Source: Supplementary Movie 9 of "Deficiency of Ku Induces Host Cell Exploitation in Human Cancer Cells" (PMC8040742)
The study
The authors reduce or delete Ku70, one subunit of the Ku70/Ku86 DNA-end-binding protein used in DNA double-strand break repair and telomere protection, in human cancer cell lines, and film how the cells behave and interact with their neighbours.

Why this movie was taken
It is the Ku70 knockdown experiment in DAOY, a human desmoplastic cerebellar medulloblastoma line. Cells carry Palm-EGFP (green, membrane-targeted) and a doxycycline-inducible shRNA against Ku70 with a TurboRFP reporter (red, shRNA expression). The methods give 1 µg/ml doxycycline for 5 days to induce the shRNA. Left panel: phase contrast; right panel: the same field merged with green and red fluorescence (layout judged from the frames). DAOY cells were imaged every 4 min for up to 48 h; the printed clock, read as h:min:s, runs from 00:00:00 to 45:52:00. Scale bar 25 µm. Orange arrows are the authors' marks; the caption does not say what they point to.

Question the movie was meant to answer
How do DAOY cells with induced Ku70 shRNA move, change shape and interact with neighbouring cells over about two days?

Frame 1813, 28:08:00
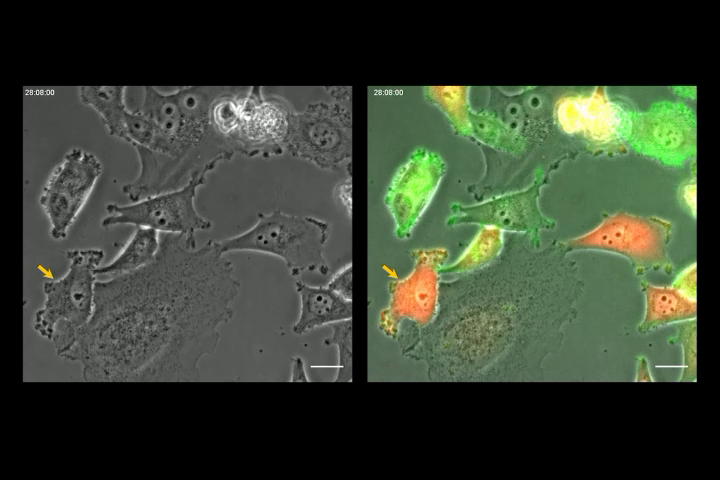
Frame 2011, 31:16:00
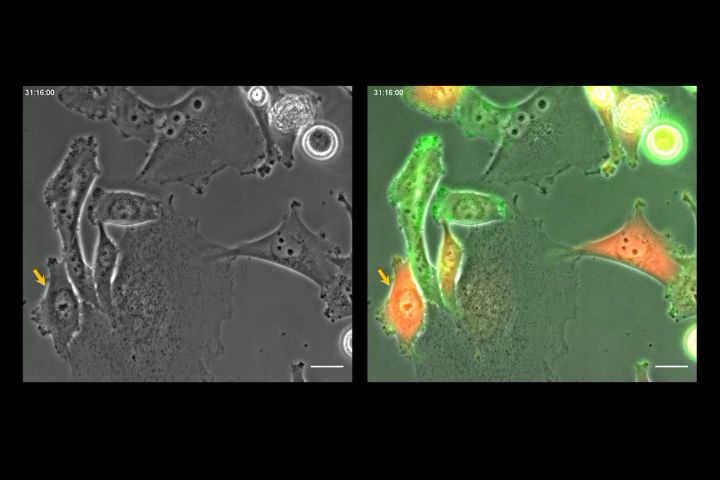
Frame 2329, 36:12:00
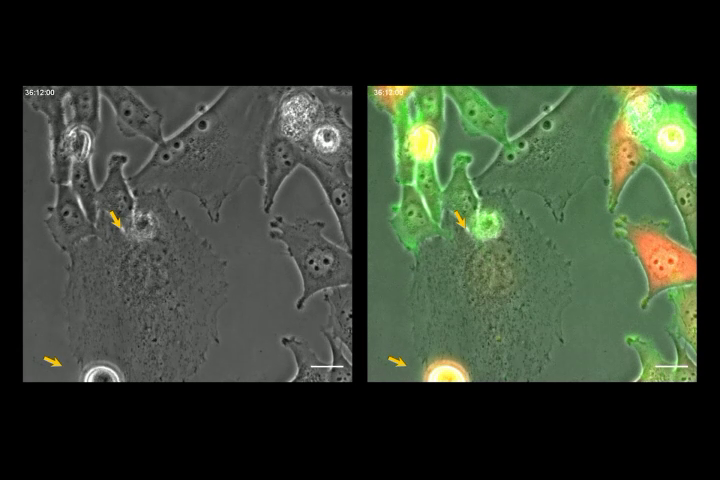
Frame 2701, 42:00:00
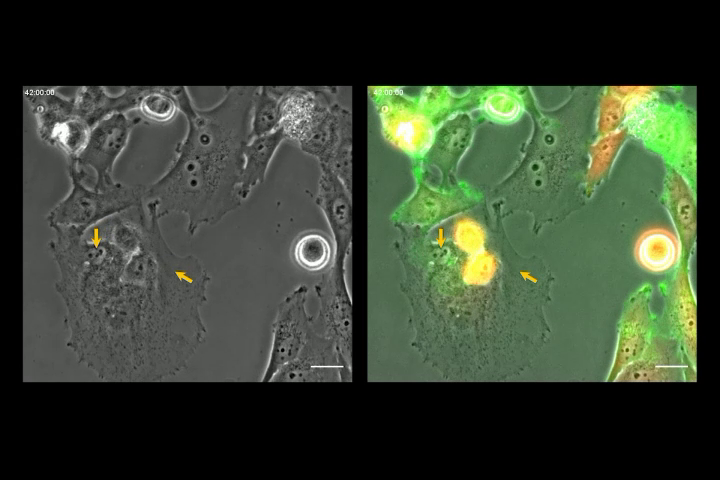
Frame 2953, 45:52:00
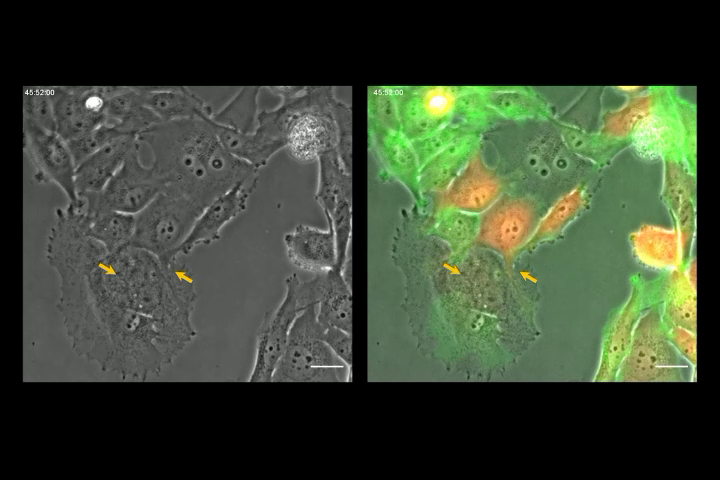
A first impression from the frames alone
The TurboRFP-positive pair loses its phase halo while staying compact beside the giant nucleus, then emerges as two living cells. Seen: after dividing (36:40) the two daughters are rounded with bright halos. By 40:40, and still at 42:00 and 43:16, they are compact and intensely fluorescent, so still thick, but phase contrast shows only grey outlines without a strong halo inside the giant's granular region. By 44:32 they radiate outward and by 45:16 they are two nucleated cells. Known: thick rounded cells in medium normally show a bright halo, and a surrounding cytoplasm of similar refractive index weakens it. Inference: both may have been enclosed by, or tucked under, the giant for about 3-4 h and then left alive. That makes this a second reversible cell-in-cell candidate, independent of the EGFP-positive daughter. TurboRFP stays confined, which argues against fusion. The notes considered entry but did not use this mismatch between thickness and halo.

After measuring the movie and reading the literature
Sister cells dim beside giant, emerge alive
In one event, two newly divided tumour cells lost their bright optical rims one after the other beside a giant cell's nucleus, stayed compact for about five hours, probably covered by the giant, and then spread out as two separate living cells.

What cannot be shown comes first. Whether the two cells were inside the giant or beneath it needs depth imaging and a label in the giant's membrane; neither exists. One control also came out partly against the reading.

A red-labelled DAOY cell divides at the edge of the field beside a very large flat cell. Both daughters, two of two in this one event, lose the bright rim that rounded cells show in medium. Rim brightness falls from about 160 to 40-60, while a detached round cell in the same frames keeps its own. The sisters dim in turn, roughly 45-55 minutes apart, and that order holds across mask settings. They stay compact beside the giant's nucleus for about five hours, then spread into two nucleated cells. The observation is therefore confirmed.

Does dimming mean burial? Ordinary daughters provide the test. A red pair away from the giant dims nearly as far, also one daughter first, simply by flattening over about an hour and a half. Dimming and its order are therefore not specific. I first thought the leading sister dimmed without changing size; a second measurement shows it broadening, while a third shows no change on the side facing the giant. That argument is withdrawn.

What survives is the mismatch the first reader proposed, in relative form. At the same outline area, the ordinary pair drops to about a fifth of its red pixels saturated, whereas this pair stays above half for hours, and falls only when it finally spreads. This is one pair against one pair, with a saturated display. A double contour and furrow also wrap the leading sister as it dims, and a green daughter beside the same nucleus is dim while compact, then regains a full rim without spreading. Together these make cover by the giant likely, about 70%. Exit by direct spreading near the giant's thin margin suits a cell beneath; the wrapping contour suits enclosure. Simple flattening on top remains at about 25%.

No other sister pair of this kind was seen in four further movies. Movie 7 shows that a cell can sit on a giant for a day with its rim bright.

The paper presents the movie as parasitic invasion and its arrow follows this pair, without describing or measuring it; it admits docking and immersion were not always separable. Two-daughter entry around mitosis is established in other lines, usually with inner-cell death (PMC5505699), and living release is also published (PMC9489212; PMC8534218). What is added is one measured example. It says nothing about Ku70.

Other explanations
1. Flattening on top of the giant, ordinary post-mitotic spreading: about 25%. For: an ordinary pair reaches the same area and halo 64 and also dims in sequence. Against: that pair loses red saturation as it flattens, whereas this pair keeps it for hours, reaches lower halo (39-56), and only flattens in the same way at 2841-2881; wrapped contour.
2. Beneath the giant, or in a fold of it: about 40%. For: giant very thin; exit is direct spreading near its thin upper-right margin with no bright round stage. Against: double contour suggests wrapping, but does not exclude this.
3. Full enclosure (mitosis-linked entosis): about 30%. For: dimming about 1-2 h after division, contour. Against: no clear vacuole round the red pair; no depth data.
4. Artefact: about 3%. Against: round control cell keeps its halo.
5. Fusion: under 2%. Against: red not seen spreading into the giant; two cells re-emerge.

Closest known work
Nearest: PMC5505699 (opened, passages): mitotic or newly divided cells, one or both daughters, enter adherent neighbours (Cdc42-depleted 16HBE; constitutively MCF7, HCT116). Same: timing after division and two-daughter entry. Differs: enclosure proved by confocal/CLEM, and most inner cells die. PMC8040742 (opened; source): same movie, general claim of entry and exit. PMC9489212 (opened, passages): transient tumour cell-in-cell, cytoplasms separate, inner cells survive and disperse; differs in trigger (T cells) and lines. PMC8534218 (opened, passages; review): entotic inner cells can survive 12 h or longer and escape. Left as new: only one measured example of a whole sister pair dimming in turn and both surviving, with enclosure unproved.

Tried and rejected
Withdrawn from my first version: 'halo halves at constant area', because a second segmentation shows the leading sister broadening; and stagger as evidence specific to the giant, because an ordinary pair also dims in sequence. Demoted: the bright pair at frames 1-71 as an 'on top of the giant' control, since its position above the giant is itself inferred. Absolute red intensity: saturated, so only the equal-area comparison is used. Pooled halo scatter: not decisive. Wrong panel offset in a check, corrected in a check. Automatic Movie 7 measure centred on the arrow, so images only. Ku70 dependence: untestable, the paper reports the behaviour in unmodified DAOY too.

